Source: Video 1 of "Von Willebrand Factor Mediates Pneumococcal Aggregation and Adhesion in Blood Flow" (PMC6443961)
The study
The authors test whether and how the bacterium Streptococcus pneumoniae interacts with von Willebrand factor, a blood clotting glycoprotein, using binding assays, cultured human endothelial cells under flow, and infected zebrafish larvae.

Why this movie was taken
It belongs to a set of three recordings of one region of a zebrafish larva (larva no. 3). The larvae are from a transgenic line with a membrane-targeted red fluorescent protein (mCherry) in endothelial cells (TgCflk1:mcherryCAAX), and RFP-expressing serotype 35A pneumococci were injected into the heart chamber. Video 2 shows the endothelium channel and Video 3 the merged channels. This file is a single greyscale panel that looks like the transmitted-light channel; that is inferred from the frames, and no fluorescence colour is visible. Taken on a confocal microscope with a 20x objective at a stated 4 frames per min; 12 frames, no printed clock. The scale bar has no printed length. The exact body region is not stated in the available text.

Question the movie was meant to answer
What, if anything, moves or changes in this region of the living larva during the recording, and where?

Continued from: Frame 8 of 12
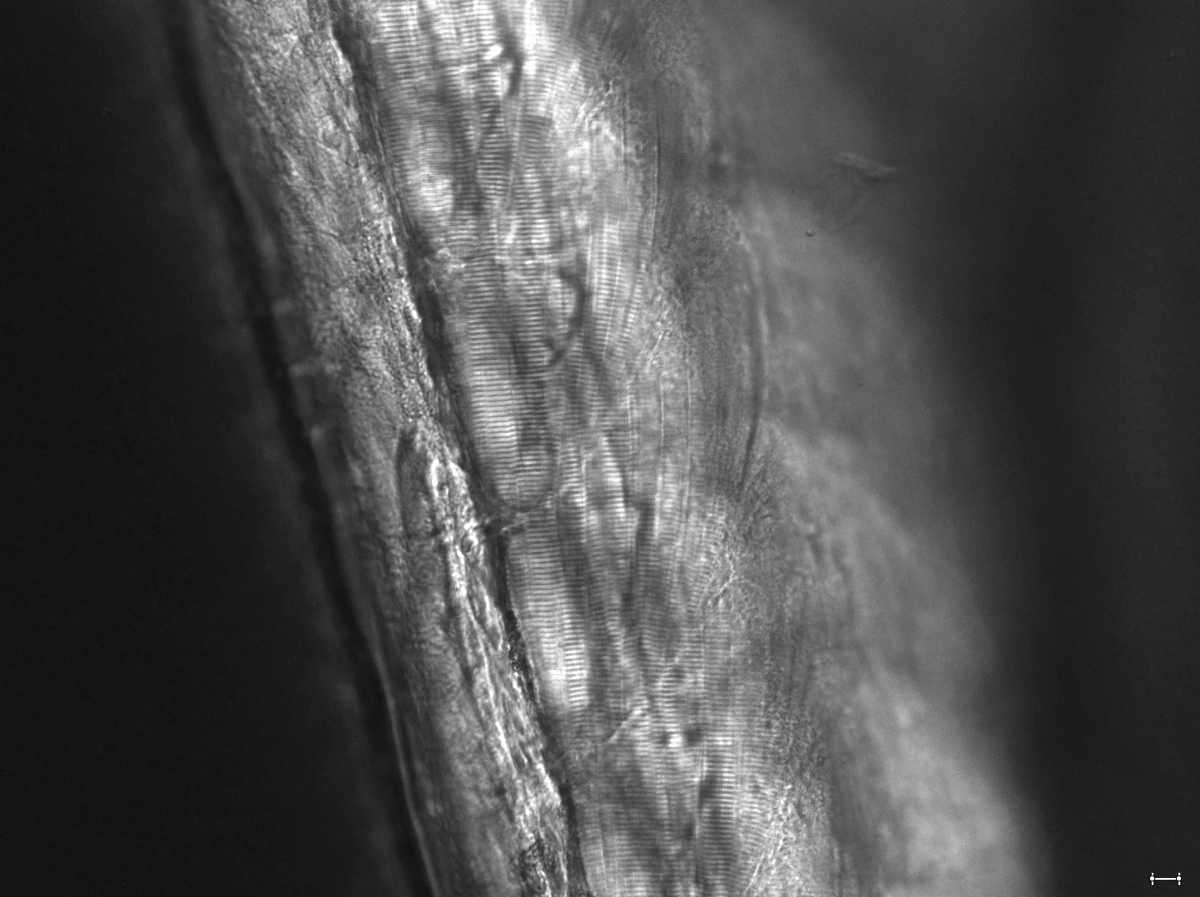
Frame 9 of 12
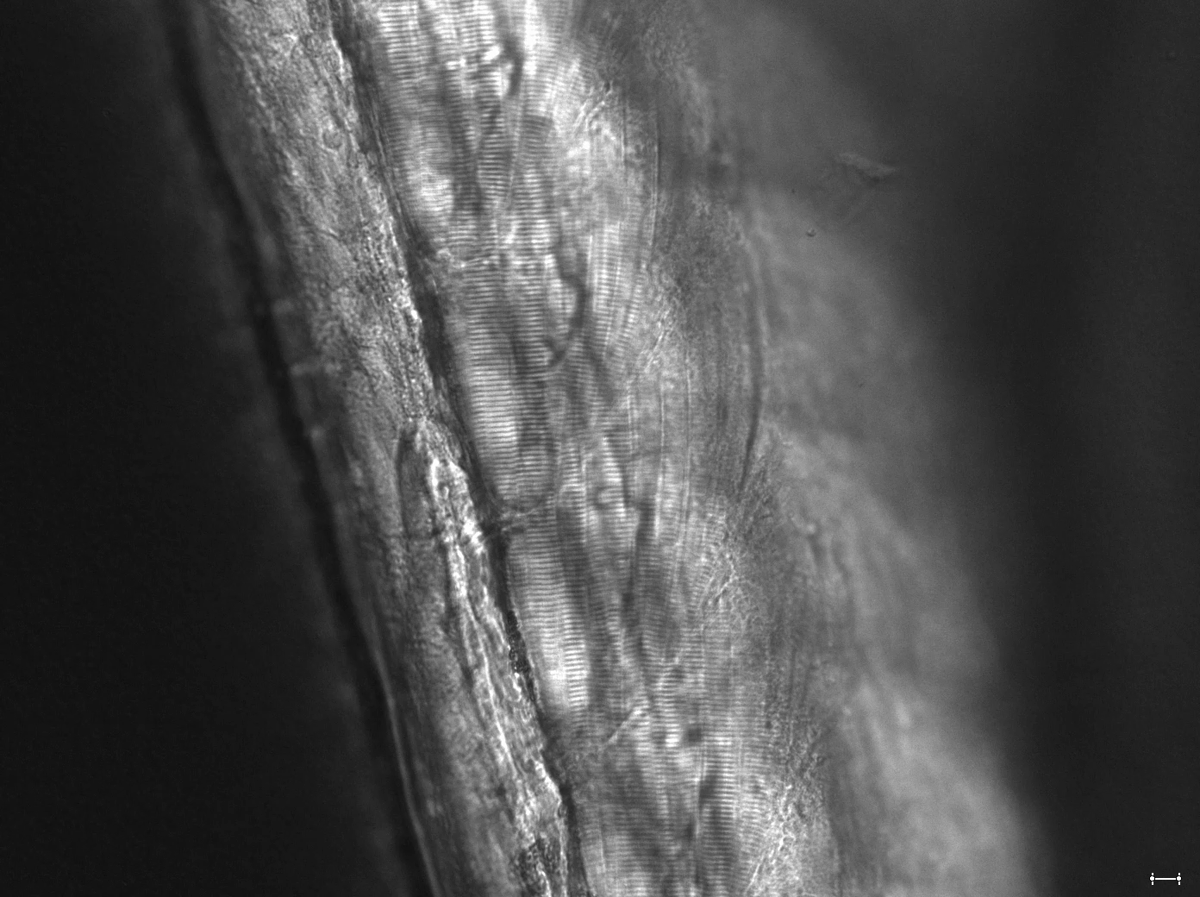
More cells move into the nearly stalled branch at the farthest segment boundary. The elongated bright body there is still creeping toward the longitudinal vessel, and a second group of small bright bodies appears ahead of it, along a stretch of the same path that had looked unchanged until the last interval. The branch may be starting to fill or move again, but the cause cannot be read here.

A cell-sized body also lies in one of the middle vessels, beside a dark channel between muscle fibres, where a small rounded outline appears that was not distinct 15 s earlier. It spans three to four sarcomere bands. If those are about 2 µm apart, as in zebrafish larvae at optimal length (PMC4814503), the body is about 7 µm across. That suits a blood cell and is large for a single pneumococcus, which is about 1 µm.

The cluster at the lower segment boundary persists, its bright body about as strong as before. The muscle stays relaxed, and neither its banding nor the skin microridges show a change of depth that would explain the new bodies.

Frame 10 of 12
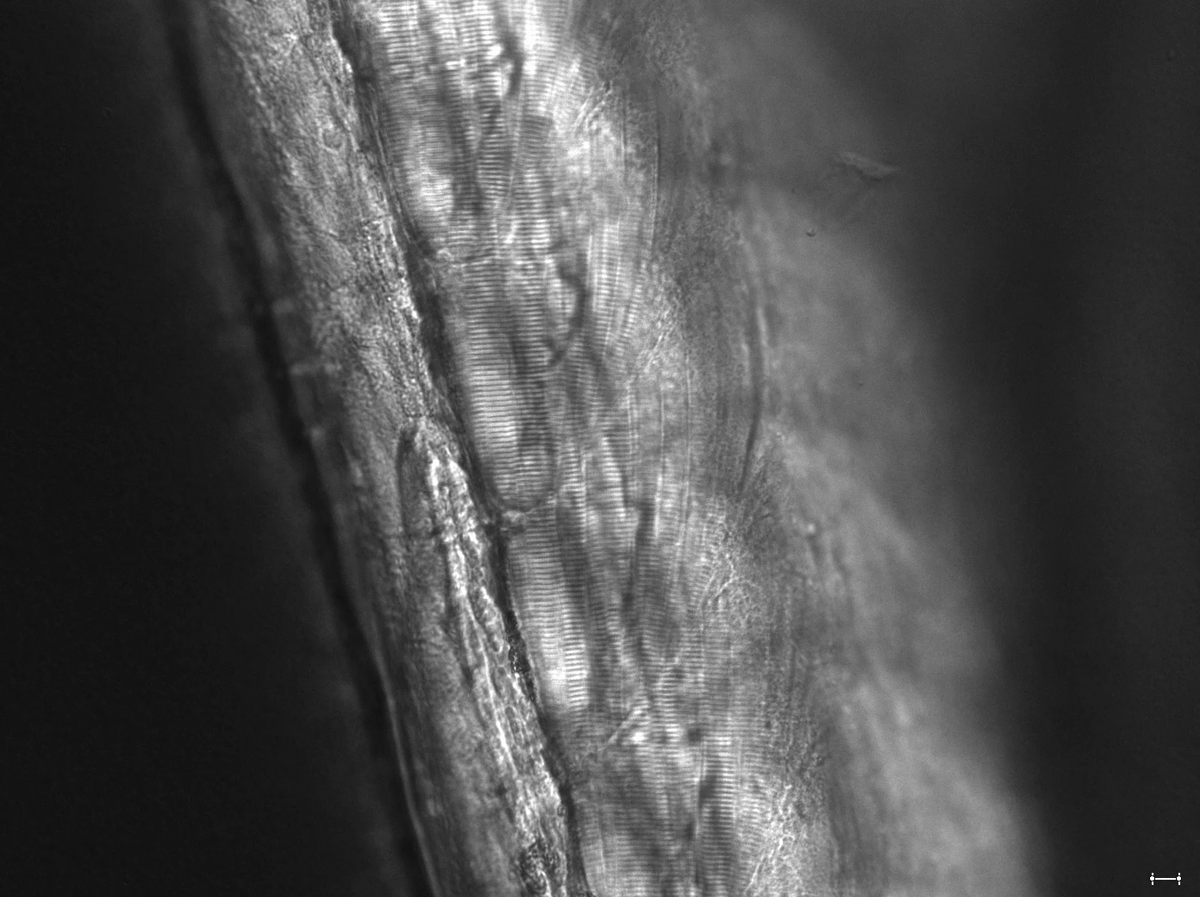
The rounded body beside the dark channel between muscle fibres is gone after about 15 s, and sarcomere bands now run through its place while the adjacent fibres stay equally sharp. That fits the earlier turnover in this segmental vessel: a blood cell has very probably passed on, although no cell was seen travelling.

At the lower segment boundary, the usual bright body dims and another appears about 13 µm away along the branch, on the far side of the small dark body, in the same place as at 45 s. The larger dark body keeps its position. The cluster may combine one stationary structure with cells that shift beside it.

In the farthest branch the elongated body and the group ahead of it barely move, with a backward shift of about 1 µm at most, so this vessel is again close to standstill while its neighbours turn over.

Where the myoseptum meets the granular strip, the crossing lines give way to a compact bright body, again probably a blood cell in the branch. The muscle stays relaxed. Flow direction in the faster vessels and bacterial attachment remain unresolved.

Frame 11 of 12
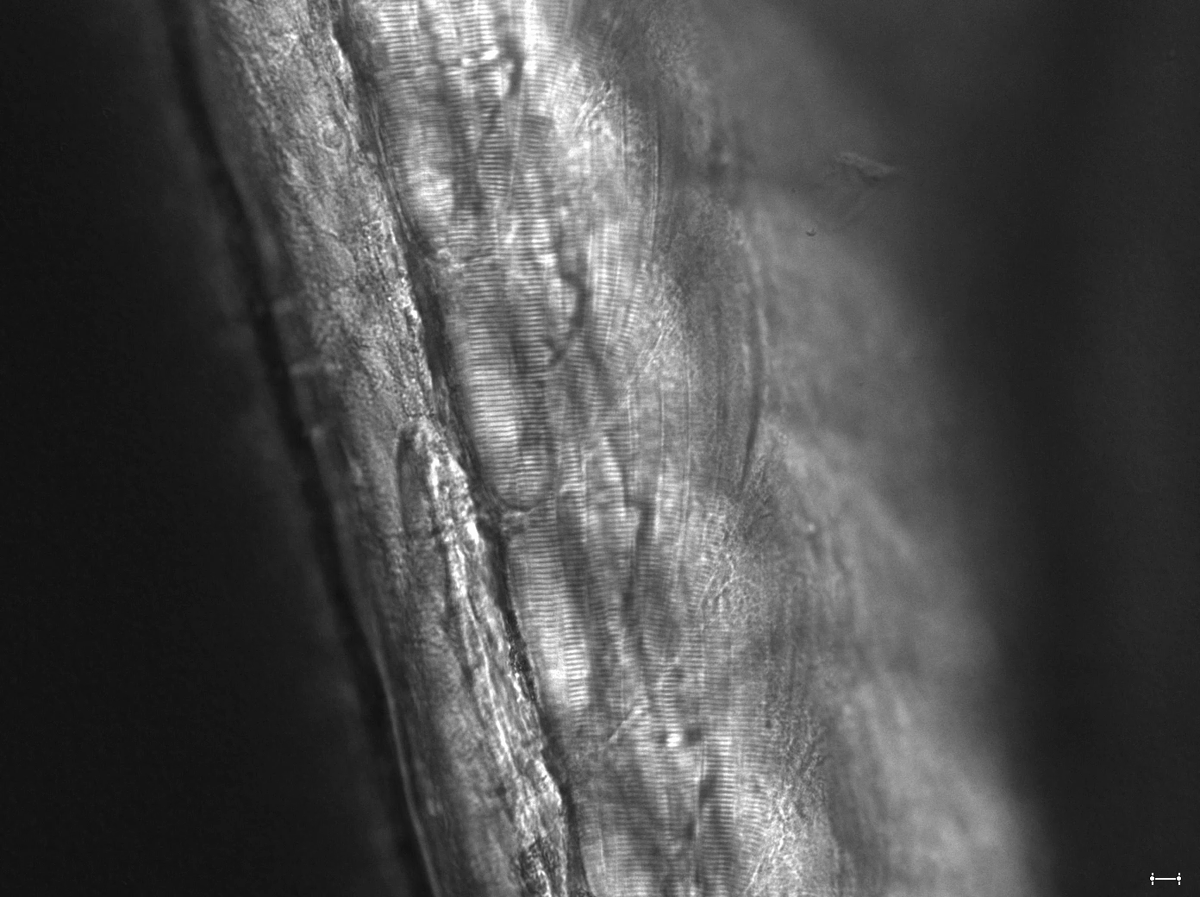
The flank's tissues stay in place while blood cells probably continue to replace one another in the two middle segmental vessels and in the longitudinal vessel. A brighter patch appears where one middle vessel crosses the upper bend of a dark channel; the channel itself is unchanged. Where the myoseptum meets the granular strip, the compact bright body fades into dimmer outlines.

In the farthest branch the contents shift again: the elongated body advances about 2 µm toward the longitudinal vessel, and the group ahead of it is rearranged into a single compact body. Movement there is stop-and-go.

At the lower segment boundary, a compact bright body again lies beside the larger dark one, and the second bright body is gone, as happened after 45 s. The return of the same arrangement favours a cell or pair of cells shifting to and fro over the arrival of unrelated cells, but their identity is not shown.

The muscle shows no contraction, with its sarcomeres aligned. The dark channels never change and are probably clefts between fibres or pigment-cell processes. Bacterial attachment cannot be judged.

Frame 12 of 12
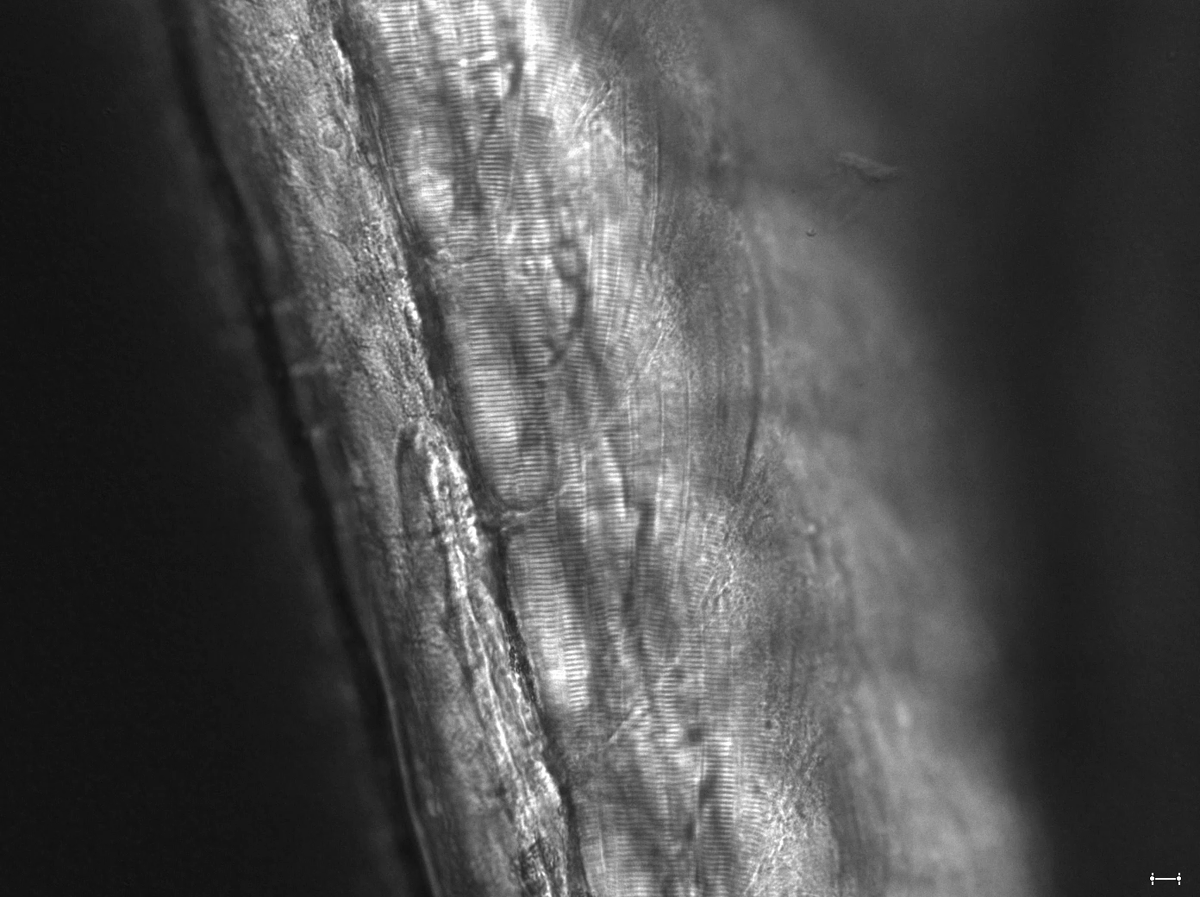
Blood cells probably keep passing through the middle segmental vessels and the longitudinal vessel while the larva's tissues stay in place. Where one middle vessel crosses the upper bend of a dark channel, a small dark, rounded outline now sits where tissue was brighter 15 s ago, as with the body that came and went in frames 9 and 10. In the farthest branch the bright body creeps on. It has covered about 9 µm toward the longitudinal vessel since frame 2, about 0.06 µm/s, whereas peak red-cell speeds in arterial intersegmental vessels of uninfected larvae are roughly 250–1,250 µm/s (PMC9251365). At the lower segment boundary, the bright body has dimmed beside its persistent dark neighbour.

Across nearly three minutes, the muscle never visibly contracts or loses its banding. The texture in the fast vessels differs as much after 15 s as after two minutes, which fits full replacement by flow and not slow focus drift. Two branches hold slow or retained bodies, which might be sluggish flow, lodged cells or small aggregates. Whether pneumococci attach to vessel walls, and whether von Willebrand factor is involved, cannot be read from this channel.

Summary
The system is the body wall of a living zebrafish larva, probably trunk or tail, where a longitudinal vessel runs along the edge of the swimming muscle and sends branches between its segments. The endothelial recording of the same field confirms this layout, although the label is weak in the farthest branch. From 0 to 165 s the muscle neither visibly contracts nor loses its sarcomere banding, probably because the larva is anaesthetised. In the longitudinal vessel and the two middle branches, cell-sized texture is replaced in every 15 s interval from the first, almost certainly by passing blood cells; one rounded body, about 7 µm across, appears at 120 s and is gone at 135 s. The other two branches differ. In the farthest, a bright body creeps about 9 µm toward the longitudinal vessel between 15 and 165 s while lengthening from about 3 to 8 µm, and more bodies appear ahead of it at 120 s. At the lower segment boundary, a dark body stays throughout while a bright neighbour shifts to and fro.

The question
The movie answers this largely. What changes are the contents of small vessels: the longitudinal vessel and its segmental branches. Muscle, cord and skin stay within about half a micrometre. Frames 1–12 show this. The texture of the fast vessels differs as much after 15 s as after two minutes, whereas neighbouring sarcomeres hardly change, so flow explains it better than focus drift. Direction can be read only for the creeping body, which moves toward the longitudinal vessel in frames 2–12. Speed and direction in the fast vessels cannot be read at 15 s intervals. Bacterial movement, attachment to vessel walls and any role of von Willebrand factor are not answered by this channel.

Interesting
1. One branch is almost stalled, at about 0.06 µm/s, while its neighbours are refreshed within 15 s. Arterial intersegmental vessels of uninfected larvae carry red cells at peak speeds of roughly 250–1,250 µm/s (PMC9251365). This could be a lodged cell, a small clot or bacterial aggregate, or a normally balanced vessel with little flow; occlusion of larval microvessels by aggregates has been proposed (PMC7494747). Confidence in the slow motion is high, in its cause low. Fast imaging of infected and mock-injected larvae, with separately coloured bacteria, would test this.

2. A dark body at the lower segment boundary persists while its bright neighbour rocks by 2–3 µm and a second bright body appears about 13 µm away at 45 and 135 s. The body might be a held blood cell, an immune cell or a pigment cell. Confidence in its persistence is high, in its identity low. Labelled red cells and macrophages, with z-stacks, would test this.

3. In the endothelial recording of this field, a bright body shows in the longitudinal vessel only at 30 s and another bright patch at a branch point only at 45 s. They could be clumped bacteria or cells carrying them passing in the blood. Confidence is low, because bacteria and endothelium share the red range. Differently coloured bacteria, imaged at 50–100 frames per second, would identify them.

